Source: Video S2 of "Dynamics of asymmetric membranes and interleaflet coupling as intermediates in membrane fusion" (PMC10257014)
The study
The authors mix two populations of synthetic giant unilamellar vesicles (GUVs, no cells), add 30 nm silica nanoparticles (25 µg/mL), which earlier work showed can promote fusion of DOPC vesicles, and film how the membranes and their lipids behave. One population is DOPC, a liquid-disordered membrane; the other is DPPC:cholesterol 7:3, a liquid-ordered membrane.

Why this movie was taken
It is one of the real-time recordings of a contacting pair, one vesicle of each type, at room temperature. Red is Rh-DOPE, put in the DOPC vesicle, a lipid dye that prefers disordered membrane. Cyan is naphthopyrene, put in the DPPC:cholesterol vesicle, a dye that prefers ordered membrane. Overlap of the two colours can look whitish. Single merged confocal view; the nanoparticles are not labelled. The printed clock runs from 0 s to about 536 s (last digit hard to read), 107 frames, so roughly 5 s apart if evenly spaced. Scale bar 10 µm.

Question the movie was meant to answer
After nanoparticles are added, what happens to the two vesicles, and how do the position and brightness of each dye along the membranes change over time?

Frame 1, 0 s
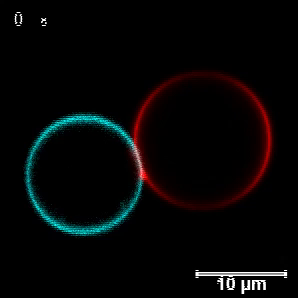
Two synthetic vesicles, one in each lipid phase, are pressed together but still hold separate membranes. In the DOPC vesicle, about 15 µm across, unsaturated chains pack loosely, so lipids diffuse fast and the bilayer bends easily; Rh-DOPE marks it. In the DPPC:cholesterol vesicle, about 13 µm across, saturated chains packed against cholesterol make a thicker, stiffer bilayer, marked by naphthopyrene. Hydration repulsion normally keeps two such bilayers apart. Silica nanoparticles, unseen here, may bind and bend both membranes, lowering that barrier. The experiment asks whether the pair only adheres, exchanges lipids, or fuses fully, and whether the phases then mix or stay as domains.

At 0 s the vesicles are docked along a patch about 4 µm long, where the dyes overlap because the bilayers lie closer than the microscope can resolve. The patch follows the curve of the ordered vesicle, so the softer DOPC membrane probably does the yielding. Away from it, each dye stays on its own vesicle, so neither fusion nor lipid transfer is evident. Rh-DOPE is concentrated at one edge of the contact, perhaps in folded membrane or a small lipid aggregate. The smooth brightness variation around each ring probably reflects polarised excitation of oriented dyes, not domains.

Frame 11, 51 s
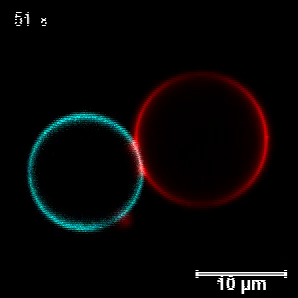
The two vesicles stay docked without fusing, but Rh-DOPE accumulates at the contact and briefly reaches past it. At 15-20 s about 3 µm of the ordered membrane, just beyond the original bright spot, gains weak Rh-DOPE and loses roughly a third of its naphthopyrene; by 25 s it has largely recovered. Opposite changes in the two dyes suggest a short-lived disordered patch, so a little DOPC-vesicle lipid may already have crossed, perhaps through a first hemifusion stalk. Whether the patch dispersed or left the focal plane is unclear.

The original bright spot peaks with this patch and then fades, while Rh-DOPE strengthens at the other end of the contact from about 25 s. The overlap stays about 4 µm long and both vesicles stay round, so the change is local: folding, closer pressing or leaflet joining. Naphthopyrene does not spread along the DOPC vesicle.

At 51 s a small Rh-DOPE-bearing body sits on the outer face of the ordered vesicle, several µm from the contact. It was absent at 45 s, so it is probably a drifting DOPC fragment or small vesicle. The DOPC outline is already nearly 3% smaller, about twice the change of the ordered one, so focus alone explains it poorly.

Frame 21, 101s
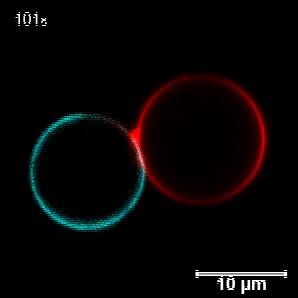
The ordered vesicle now carries clear disordered patches, so DOPC-vesicle lipid has probably entered its membrane without full fusion. By 61 s, about 3 µm of its ring on the side away from the contact loses naphthopyrene and shows Rh-DOPE, beside the small attached body. The patch looks dim, but it is about four-fifths as bright as DOPC membrane of the same orientation, so it is rich in DOPC-vesicle lipid. This complementary exchange of dyes marks a phase-separated domain; adhering debris would leave naphthopyrene in place. The body may have delivered the lipid by fusing there. By 71 s both have left the plane, probably by the domain moving around the sphere, though dispersal is possible.

Meanwhile Rh-DOPE builds into a wedge at the contact edge opposite the original bright spot. From about 86 s, naphthopyrene fades in the adjoining membrane, leaving a dim Rh-DOPE arc of roughly 5 µm by 101 s. Lipid may be flowing through a hemifusion stalk here, or an earlier domain may have drifted in. The DOPC outline shrinks nearly 4% while the ordered one does not change, which fits lipid loss from the DOPC vesicle better than a focus shift.

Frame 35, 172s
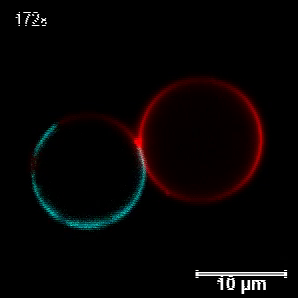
The ordered vesicle is converting to disordered membrane outward from the contact, most simply explained by DOPC-vesicle lipid entering there. The change is unsteady. At 106 s naphthopyrene refills most of the arc; by 121 s the arc has abruptly lost it all and gained a sharp front, which then creeps outward to give about 10 µm, nearly a quarter of the ring. The abrupt boundary suggests coexisting liquid phases held apart by line tension, as in other phase-separated GUVs. The arc holds about half the Rh-DOPE of DOPC membrane at matching orientation, as expected if one leaflet crossed (hemifusion) or if DOPC-vesicle lipid was diluted.

Naphthopyrene also leaves the wedge half of the contact, so the dual-dye overlap shortens from about 4 to 3 µm.

A second disordered domain enters the plane on the far side by 116 s and moves along the ring towards the arc. A Rh-DOPE body rides at its leading edge at 157-162 s, making rotation out of plane likelier than dispersal for the earlier pair.

The wedge grows until about 131 s, then loses more than half its bright area by 152 s while the arc still lengthens, perhaps as stored lipid is consumed. The DOPC outline falls nearly another 4%, the ordered one under 1%.

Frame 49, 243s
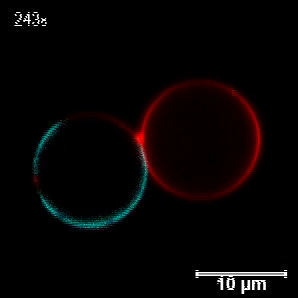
Conversion of the ordered vesicle stalls over this interval, and its disordered domains mainly rearrange. The front of the Rh-DOPE arc retreats about 1.5 µm towards the contact by about 200 s, then recovers much of the way, so the earlier advance need not mean steady feeding. A domain turning or changing shape through the focal plane fits better.

The smaller far-side domain nearly leaves the plane by 182 s, then one about 4 µm long appears by 197 s, as the arc front retreats, and narrows by 243 s. The opposite changes of the two fit a turning vesicle, and their sharp edges show that the phases stay unmixed.

The DOPC vesicle shrinks about 4% in diameter, the same slow rate as before, while the ordered one does not change. Its roundness means that it loses both membrane and lumen water. Full transfer of that lipid should visibly enlarge the ordered vesicle, and shrinkage continues while the arc stalls, so much of it probably goes elsewhere. The wedge regrows slightly, weakening the consumption idea, and brief Rh-DOPE specks could be buds. In other work, DOPC vesicles that engulf silica nanoparticles shrink continuously and lose lumen fluid (PMC4311713); that may apply here. Naphthopyrene still stays off the DOPC vesicle.

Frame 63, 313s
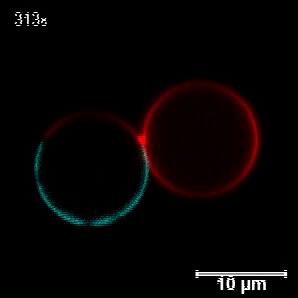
The ordered vesicle's scattered disordered patches are probably merging into one large domain at the contact. At 263 s the small far-side domain is still separate; by 268 s its Rh-DOPE has left the plane and the arc has jumped about 2-3 µm towards its former site, roughly the length that disappeared. Line tension favours such coalescence, because one domain has less boundary than two. The front then holds almost still to 313 s, unlike its earlier swings, which favours a lasting merger over a turning domain and over steady feeding. The merger itself is not visible, and a stretch of thinned naphthopyrene remains near the old site at 268 s, so part of the domain may simply have moved. The arc now spans about 12 µm, nearly a third of the ring.

Between 273 and 303 s, narrow naphthopyrene gaps open, one not far from that old site and one farthest from the wedge, and the latter remains at 313 s. They may be small disordered domains, but no Rh-DOPE is detectable in them.

The wedge shrinks by about half. The DOPC vesicle loses nearly another 4% in diameter. Fleeting Rh-DOPE specks lie on or just inside its membrane, so inward buds could take up some of the lost area. It still carries no visible naphthopyrene.

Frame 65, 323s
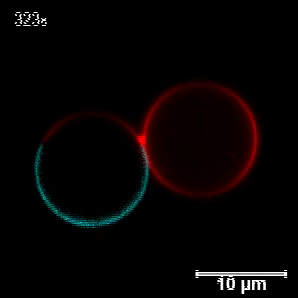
The ordered vesicle keeps its two-phase arrangement, with one large disordered domain beside the contact and a continuous ordered membrane over the rest of the ring. The remaining narrow naphthopyrene gap, less than 1 µm wide and opposite the domain, largely fills by 318 s and is gone by 323 s. If it was a small disordered domain, diffusion could carry it out of the focal plane in a few seconds. Because no Rh-DOPE appeared in it, a brief local loss of signal is equally possible, so the gap is weak evidence for a further domain.

The large domain's far front moves less than 0.5 µm, too little to show renewed growth. The DOPC vesicle continues to shrink very slightly, at about its earlier rate, so that it now matches the ordered vesicle at about 12.3 µm; 10 s is too short to say whether lipid is still crossing the contact. The wedge and overlap persist, naphthopyrene remains off the DOPC vesicle, and the membranes have not fully fused.

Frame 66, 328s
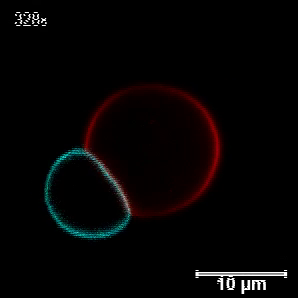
Membrane connection abruptly advances in under 5 s: the ordered vesicle probably loses its disordered domain, and much of its lumen, to the DOPC vesicle. The large domain and the wedge both disappear. The DOPC vesicle widens from about 12.3 to 14.2 µm, while the ordered body shrinks from 12.3 to about 10 µm and regains a continuous naphthopyrene outline. If both parts are symmetrical about their common axis, total volume is unchanged to within a few per cent, favouring a fusion pore between lumens over leakage, though the pair has also moved and may have tilted.

Fusion probably ran through the like-phase route, disordered domain into DOPC membrane. The wedge may have supplied extra area.

Yet the two phases have not mixed, and a wall about 9 µm long with both dyes still divides the compartments. Each dye is about as bright in the wall as in the free membrane of its own phase, which suggests two adhering bilayers left after the ordered part resealed, more than a single shared hemifusion diaphragm. The pore may lie outside this plane or may have closed. Lumens are unlabelled, so content mixing is unproven.

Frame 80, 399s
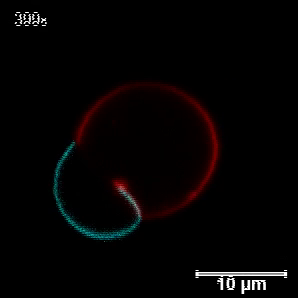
The pair now forms one membrane-bound body, as the dividing wall opens without the two phases mixing. By 354 s naphthopyrene starts to disappear from one end of the wall, and by 364 s about half of it carries only dim Rh-DOPE. This stretch is probably a single disordered bilayer (a hemifusion diaphragm), although a disordered domain against DOPC membrane would look similar; another pair in this study also cleared naphthopyrene from its contact wall before fusing. Its Rh-DOPE fades progressively from 359 s to a trace by 384-389 s, leaving a gap of about 6 µm that visibly joins the lumens. Such gradual loss looks less like sudden rupture in this plane than like a pore rim sweeping through it from above or below.

The rest of the wall remains as a curling, dual-dye flap, probably ordered and DOPC bilayers still adhering. Rh-DOPE gathers at its free edge, where soft disordered lipid could line the tight fold and the receding diaphragm may add membrane. The neck widens from about 9 to 11 µm, and the outer ring keeps a sharp phase boundary.

The abrupt change at 328 s may therefore have been a partial or out-of-plane connection; this could be that pore widening or a new opening.

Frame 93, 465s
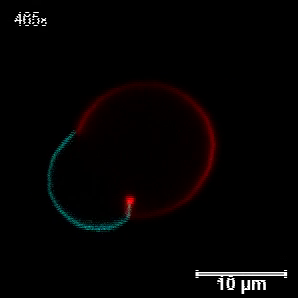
The fused body is slowly clearing the remnant of its dividing wall, and the two phases still do not mix. The dual-dye flap shortens steadily from about 4.2 to 1.9 µm while swinging into line with the outer membrane. If it is two adhering bilayers, they are probably peeling apart from the free edge and returning lipid to their own sides. Membrane tension and relief of the tight fold could drive this. The slow pace, about 0.04 µm/s, suggests resistance from adhesion, perhaps by unseen nanoparticles, or from the viscous ordered bilayer.

Rh-DOPE at the free edge becomes brighter and more compact although the ring dims slightly, probably from bleaching. Disordered lipid is therefore likely gathering there as the flap retracts, in a bud or crumpled fold.

The neck stays near 11 µm and the ordered cap's outer arc barely lengthens, so the released membrane may go out of plane or into that body. Both phase boundaries remain sharp, which supports merged lumens enclosed by a stable two-phase membrane.

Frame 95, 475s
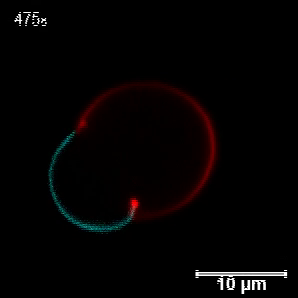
The fused body keeps its two-phase architecture while the last of its dividing wall recedes slightly. The dual-dye flap shortens from about 1.9 to 1.6 µm and its base moves outward, so the ordered cap reaches a little farther towards the DOPC side and the neck widens by perhaps 0.3 µm, which fits continued peeling and return of membrane to the outer surface. Rh-DOPE stays concentrated at the free edge.

The sudden dimming and shrinkage at 470 s reverses by 475 s and is best read as a focus excursion, not loss of volume. In that plane the flap is absent, so the remnant is probably local rather than a collar around the neck. A straight edge of faint Rh-DOPE haze spans the neck, probably the phase boundary seen near the top or bottom of the body, although a thin residual septum there cannot be excluded.

By 475 s a small Rh-DOPE body sits on the DOPC membrane near the opposite phase boundary, perhaps a bud or an attached vesicle carried into plane.

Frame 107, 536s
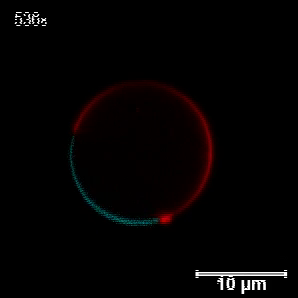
The fused vesicle finishes its merger by relaxing into a single two-phase sphere. The flap is nearly gone by 485 s. The notch at its base then opens, mostly between 490 and 505 s, as the neck widens from about 11 to 13.5 µm. Rapid rounding suggests the remnant had pinned the neck. Line tension at the phase boundary favours a pinched neck, so membrane tension probably dominates once it releases; in other work, tension also favours the widening of late fusion pores (PMC7615193).

Estimated volume is roughly unchanged (diameter about 15.7 µm at 511 s and 15.4 µm at 536 s), so rounding needs slightly less membrane. The Rh-DOPE body that persists at one boundary may hold some excess. The body at the other boundary disappears by 495 s.

The phases remain unmixed: naphthopyrene marks about a third of the ring, Rh-DOPE the rest, with sharp boundaries. The ordered arc shortens by about 2 µm, largely as the cap flattens, which need not mean lipid loss. No septum crosses the sphere, making the residual one considered earlier unlikely. This supports full fusion without phase mixing, although lumen mixing was not labelled.

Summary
A liquid-disordered DOPC vesicle and a liquid-ordered DPPC:cholesterol vesicle adhere, join and become one sphere whose two phases stay apart. At 0 s they are docked with separate membranes. Rh-DOPE gathers at the contact, a faint disordered patch flickers beside it at 15-20 s, and by 61 s a clear disordered domain appears in the ordered vesicle. From about 86 s another spreads, unsteadily, from the contact, spanning nearly a third of the ring by 313 s. Lipid passing through a hemifused contact probably supplies it, although delivery by small DOPC vesicles and domains turning through the focal plane could contribute. Meanwhile the DOPC vesicle shrinks steadily from about 14.8 to 12.3 µm.

Between 323 and 328 s the large domain vanishes and the DOPC side swells at the ordered side's expense with little change in total volume, probably through a first fusion pore. A dividing wall remains, opens between 354 and 389 s, and its flap retracts by about 485 s. Membrane tension then probably rounds the body against line tension, leaving a sphere about 15.4 µm across at 536 s.

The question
The movie answers clearly for the outcome and only partly for the mechanism. The vesicles fuse into one two-phase membrane (0, 323, 399 and 536 s). Rh-DOPE concentrates at the contact, then forms dim arcs on the ordered vesicle where naphthopyrene is lost (61-323 s, clear at 172 s). Naphthopyrene never visibly spreads along the DOPC membrane and ends on about a third of the ring, beside Rh-DOPE at sharp boundaries. It dims throughout, to roughly half on the remaining ordered membrane by 323 s, and Rh-DOPE on the ring dims more slowly, probably partly from bleaching. One plane, unlabelled lumens and no particle-free control leave hemifusion, content mixing and the nanoparticles' role unproven.

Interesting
1. The DOPC vesicle loses roughly 30% of its area and over 40% of its volume before fusion, at a nearly constant pace, while the ordered one in the same plane barely changes, so focus is unlikely to explain it. Elsewhere, DOPC vesicles engulfing silica nanoparticles shrink in this way, but gel-phase vesicles took particles up too (PMC4311713), so softness alone may not explain the difference. DOPC vesicles in three other pairs of this study did not shrink over about 4 to 100 s. Confidence is high for the shrinkage and low for the cause. Labelled particles, z-stacks and a particle-free control would test it.

2. The ordered vesicle acquires a large disordered domain before the abrupt connection, so lipid transfer may create a soft, like-phase site for fusion. In supported membranes, disordered lipid gathers and ordered domains deplete at the contact during hemifusion, lowering the barrier (PMC4455132). The sequence is clear here; causation is a guess. Ordered vesicles made with preformed disordered domains should then fuse sooner, and lumen dyes would time the pore.

3. Rh-DOPE collects at the flap's edge and remains as a bright body at the phase boundary. Merging two spheres at constant volume frees about a fifth of their area, so this body may store excess membrane. Confidence is low to moderate. Three-dimensional imaging and micropipette aspiration could show whether tension draws it back.

